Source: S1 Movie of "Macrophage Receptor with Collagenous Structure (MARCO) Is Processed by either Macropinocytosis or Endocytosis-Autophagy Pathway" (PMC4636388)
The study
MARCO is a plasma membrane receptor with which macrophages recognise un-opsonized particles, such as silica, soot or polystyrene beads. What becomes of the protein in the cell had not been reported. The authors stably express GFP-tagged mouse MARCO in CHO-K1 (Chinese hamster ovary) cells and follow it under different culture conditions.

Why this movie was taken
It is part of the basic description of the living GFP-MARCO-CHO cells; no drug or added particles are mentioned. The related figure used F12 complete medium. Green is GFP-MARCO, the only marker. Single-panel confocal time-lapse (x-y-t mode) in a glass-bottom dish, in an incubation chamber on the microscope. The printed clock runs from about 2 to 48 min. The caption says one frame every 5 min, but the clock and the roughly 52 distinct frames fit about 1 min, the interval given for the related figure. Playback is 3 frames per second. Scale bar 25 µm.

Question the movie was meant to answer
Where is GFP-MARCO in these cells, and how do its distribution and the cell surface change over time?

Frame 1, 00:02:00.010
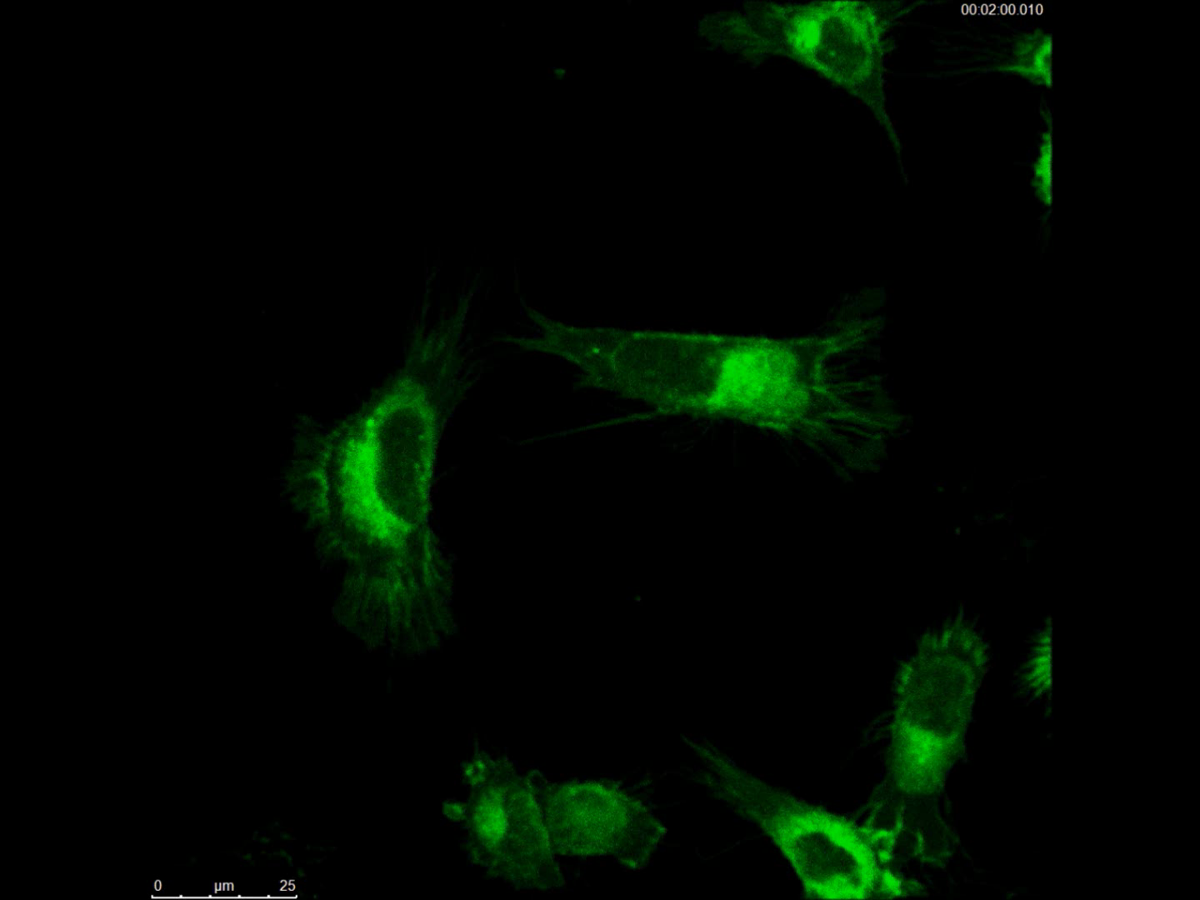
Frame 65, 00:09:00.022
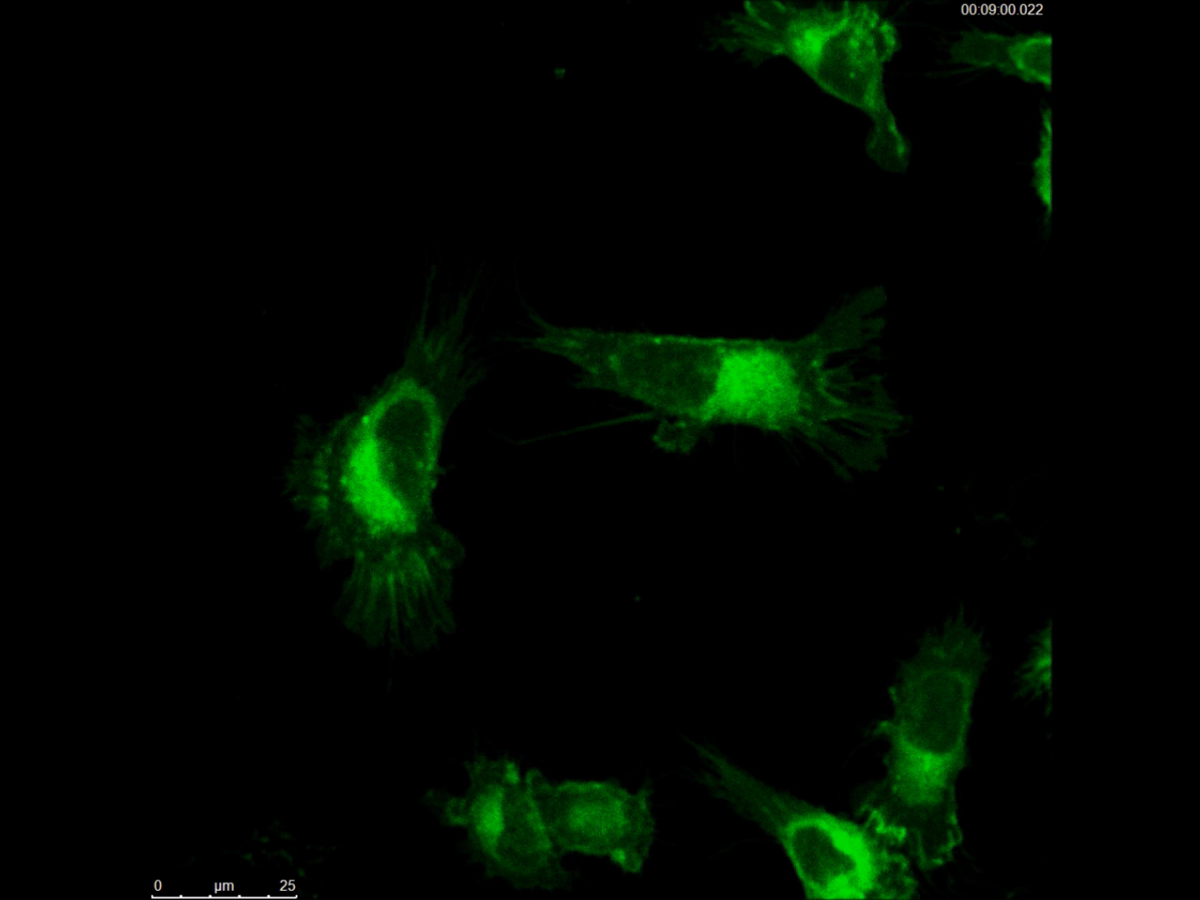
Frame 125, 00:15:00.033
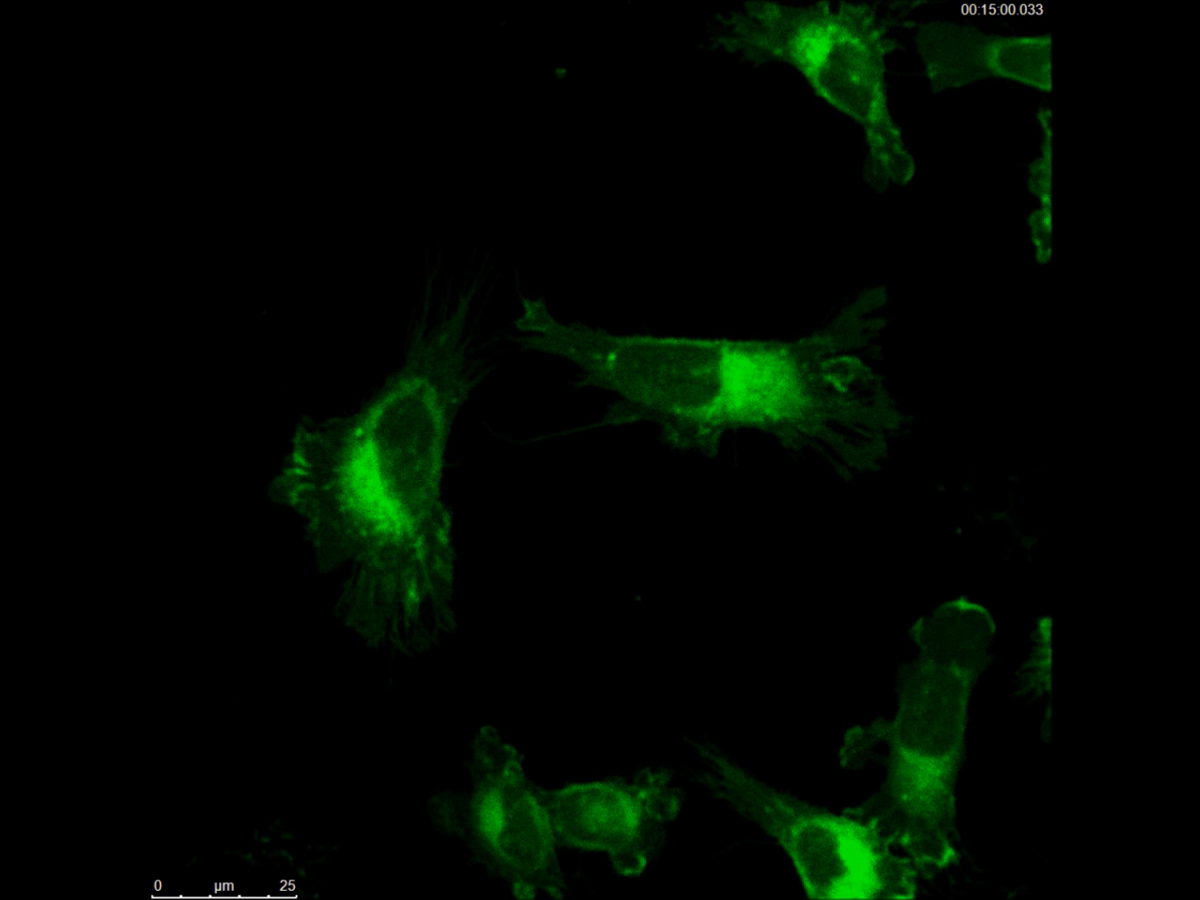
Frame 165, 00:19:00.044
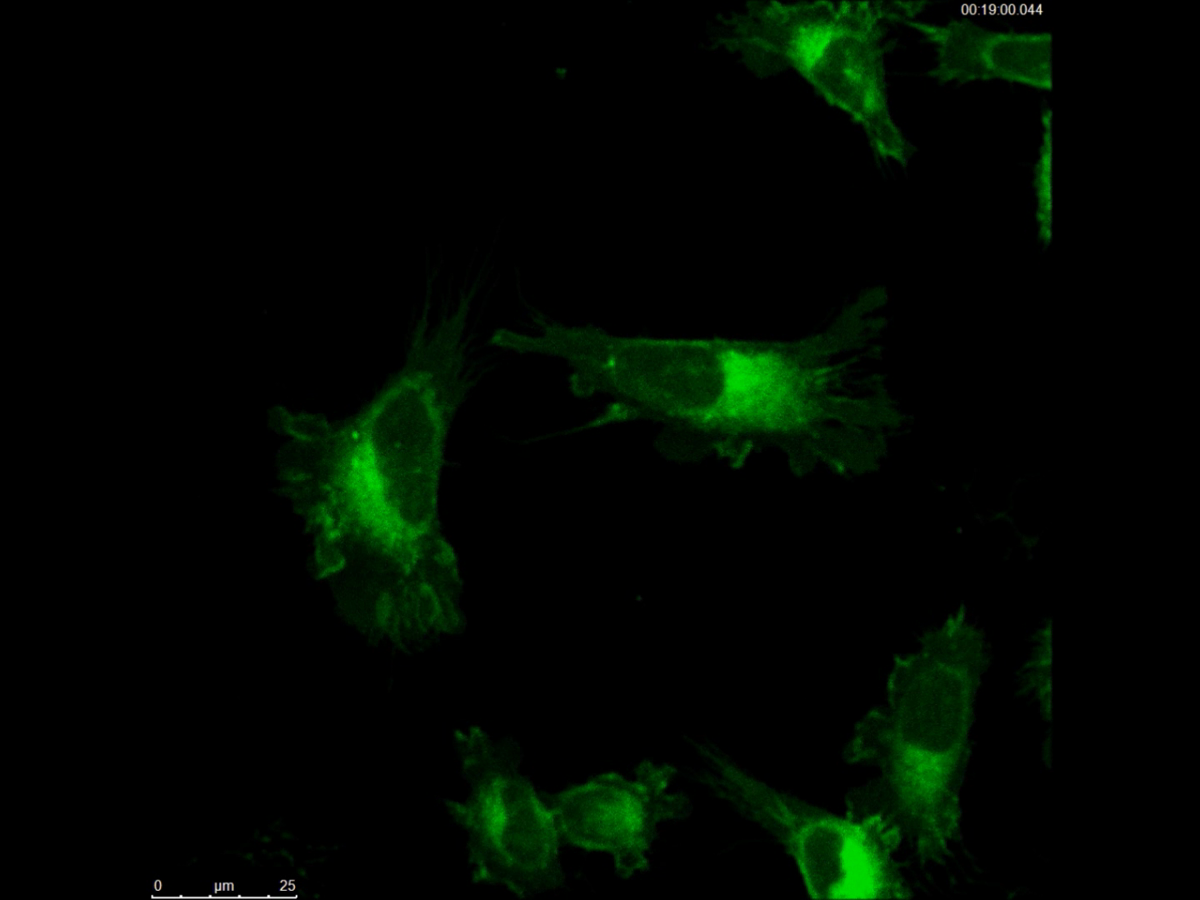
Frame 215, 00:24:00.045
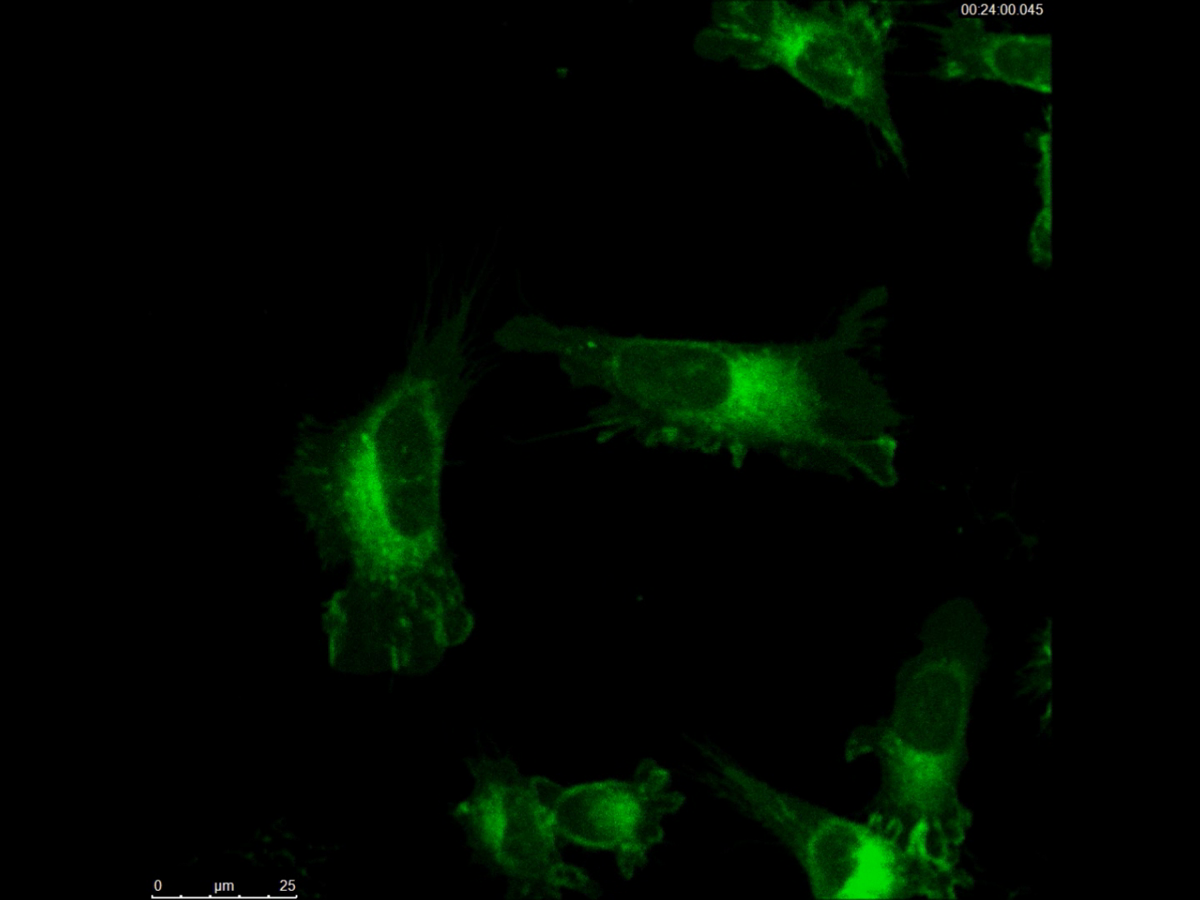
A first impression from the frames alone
The cells may begin contracted and spend the first part of the movie recovering, so the spreading may not be steady-state behaviour. Seen: at 2-7 min the edges of separate cells are ribbed, serrated or drawn into thin tapers, and smooth broad sheets are scarce. From about 10-14 min several cells that do not touch open smooth lamellipodia, and the notes measure about threefold faster edge turnover by 15-24 min. Known: cooling, medium change or handling can make cells contract, and cells can respond to repeated laser exposure. Inference: a shared recovery or light response could explain the timing and much of the footprint growth, without any change in MARCO. Coincidence among a few cells is also possible.

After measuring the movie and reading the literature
Some cell edges start quiet, then become active
In this one movie, six of ten measured cells or part-cells begin with quiet edges that move about two to four times faster 10-20 minutes later, while three hardly change and one slows, so the opening minutes are not steady behaviour for many of the cells, but the cause cannot be told from the movie.

What cannot be settled comes first. The cause of the early behaviour needs equilibrated cells, varied light and untransfected cells, and neither the paper nor its other movie supplies them. What can be settled is whether the opening minutes resemble the rest.

For many cells they do not. The movie has 47 distinct images at one per minute. Edge turnover, the area gained and lost per minute, rises at least 1.7-fold from 3-8 to 15-24 min in 6 of 10 regions; 3 are flat and 1 falls. The strongest are left (14.2 to 51.7 um2/min), central (20.7 to 56.5) and lower-right (6.2 to 15.2); the upper cell rises less (13.2 to 23.3), and two slivers at the image edge are weak. Frayed ends and tapers give way to sheets. The region that slows, upper-right, opens early from a narrow body with long fibres.

The start is not common to all cells. Both doublet cells ruffle at full rate from the first minute, and onsets elsewhere run from about 4 to 14 min. Even so, overlapping quiet openings exceed a circular-shift expectation, and no single region carries the result. This is one field, so the p values are indicative.

Imaging faults do not explain the rise: it survives drift correction, three thresholds, and uniform dimming and blurring. Some focus change remains possible, because fine detail declines and fibres and perinuclear signal dim.

The cause is inference. I put staggered recovery from handling or cooling at about 40%, independent phases at 30% and light at 20%. Recovery fits the overlap in timing. Against it, narrow structures fall in only 3 of 6 regions, re-covering of ground between fibres is clear in only 1 of 6, drift shows no settling, and fibre fans and serrated rims are this line's published look. Light before the first image is unrecorded.

The paper reports no trend and no equilibration time. Its Fig 1A panels match clock 31-36 min, the active period, so its macropinocytosis description stands. Cooling is known to suppress T-cell lamellipodia and blue light to alter PC3 motility, which makes this a familiar caution: do not pool rates from the first 10-15 min with later ones. The deciding test is two hours on the stage first, with distant fields imaged once. A handling effect predicts no shared quiet start; a light effect predicts a rise only where the laser scanned repeatedly.

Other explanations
1. Independent quiet and active phases, coincidence in one field, about 30%. For: staggered onsets, 3 of 10 flat and 1 falling, uncorrelated detrended fluctuations, fibre-fringed edges normal for the line. Against: circular-shift p of 0.0005-0.023 for a shared quiet window, weakened by trending series and few cells.
2. Light-stimulated edge activity, about 20%. For: activity rises with exposure time in 6 of 10; low-intensity 465-495 nm light raised PC3 motility (PMC8718804). Against: flat or falling regions under the same scan; PC3 effect was measured over hours and scales with intensity. The first image is already frayed, but earlier scanning is unrecorded, so light is not excluded even for that.
3. Focus change contributing, about 5% as the main cause. For: loss of fine detail, dimmer fibres and central perinuclear signal, larger right-hand debris signal. Against: sheets visible directly; uniform dimming and blurring do not remove the rise; doublet and lower-middle unaffected.
4. A MARCO-driven change or another cause, about 5%. No untransfected control; GFP redistribution cannot be separated from flattening or focus.

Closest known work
Nearest: PMC13147160 (opened): cooling below 32 C suppresses T-cell lamellipodial motion and rounds the cells. Same: edge activity depends on culture conditions. Differs: T cells, controlled temperature; here temperature history is unknown.
PMC8718804 (opened): low-intensity blue light raises, higher intensity lowers, PC3 motility. Differs: hours, whole-cell speed.
PMC7733512 (opened): GFP-MARCO-CHO cells carry both dendritic and lamellipodia-like structures. Same cells and edge forms; no early time trend in the passages read.
PMC4636388 (source, opened): same movie, trend not reported.
Left as new: only the description that 6 of 10 regions in this movie start quiet, a caution for measuring it. Searches found nothing closer (titles and openings only).

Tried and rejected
All cells starting quiet: rejected, 3 of 10 flat and 1 of 10 falling. A sharp shared trigger: rejected, onsets about 4 to 14 min. Fibre-guided refilling as a rule: clear in 1 of 6 only. General loss of ribs: 3 of 6 only. Threshold, drift, uniform dimming or blur as sole cause: rejected. Dependence on one cell: rejected by leave-one-out. Settling xy drift: not seen. An earlier draft's statements that light before frame 1 was limited to three exposures, and that GFP per cell was conserved within a few per cent, are withdrawn: prior scanning is unknown, and regional totals change by up to 20-60%.

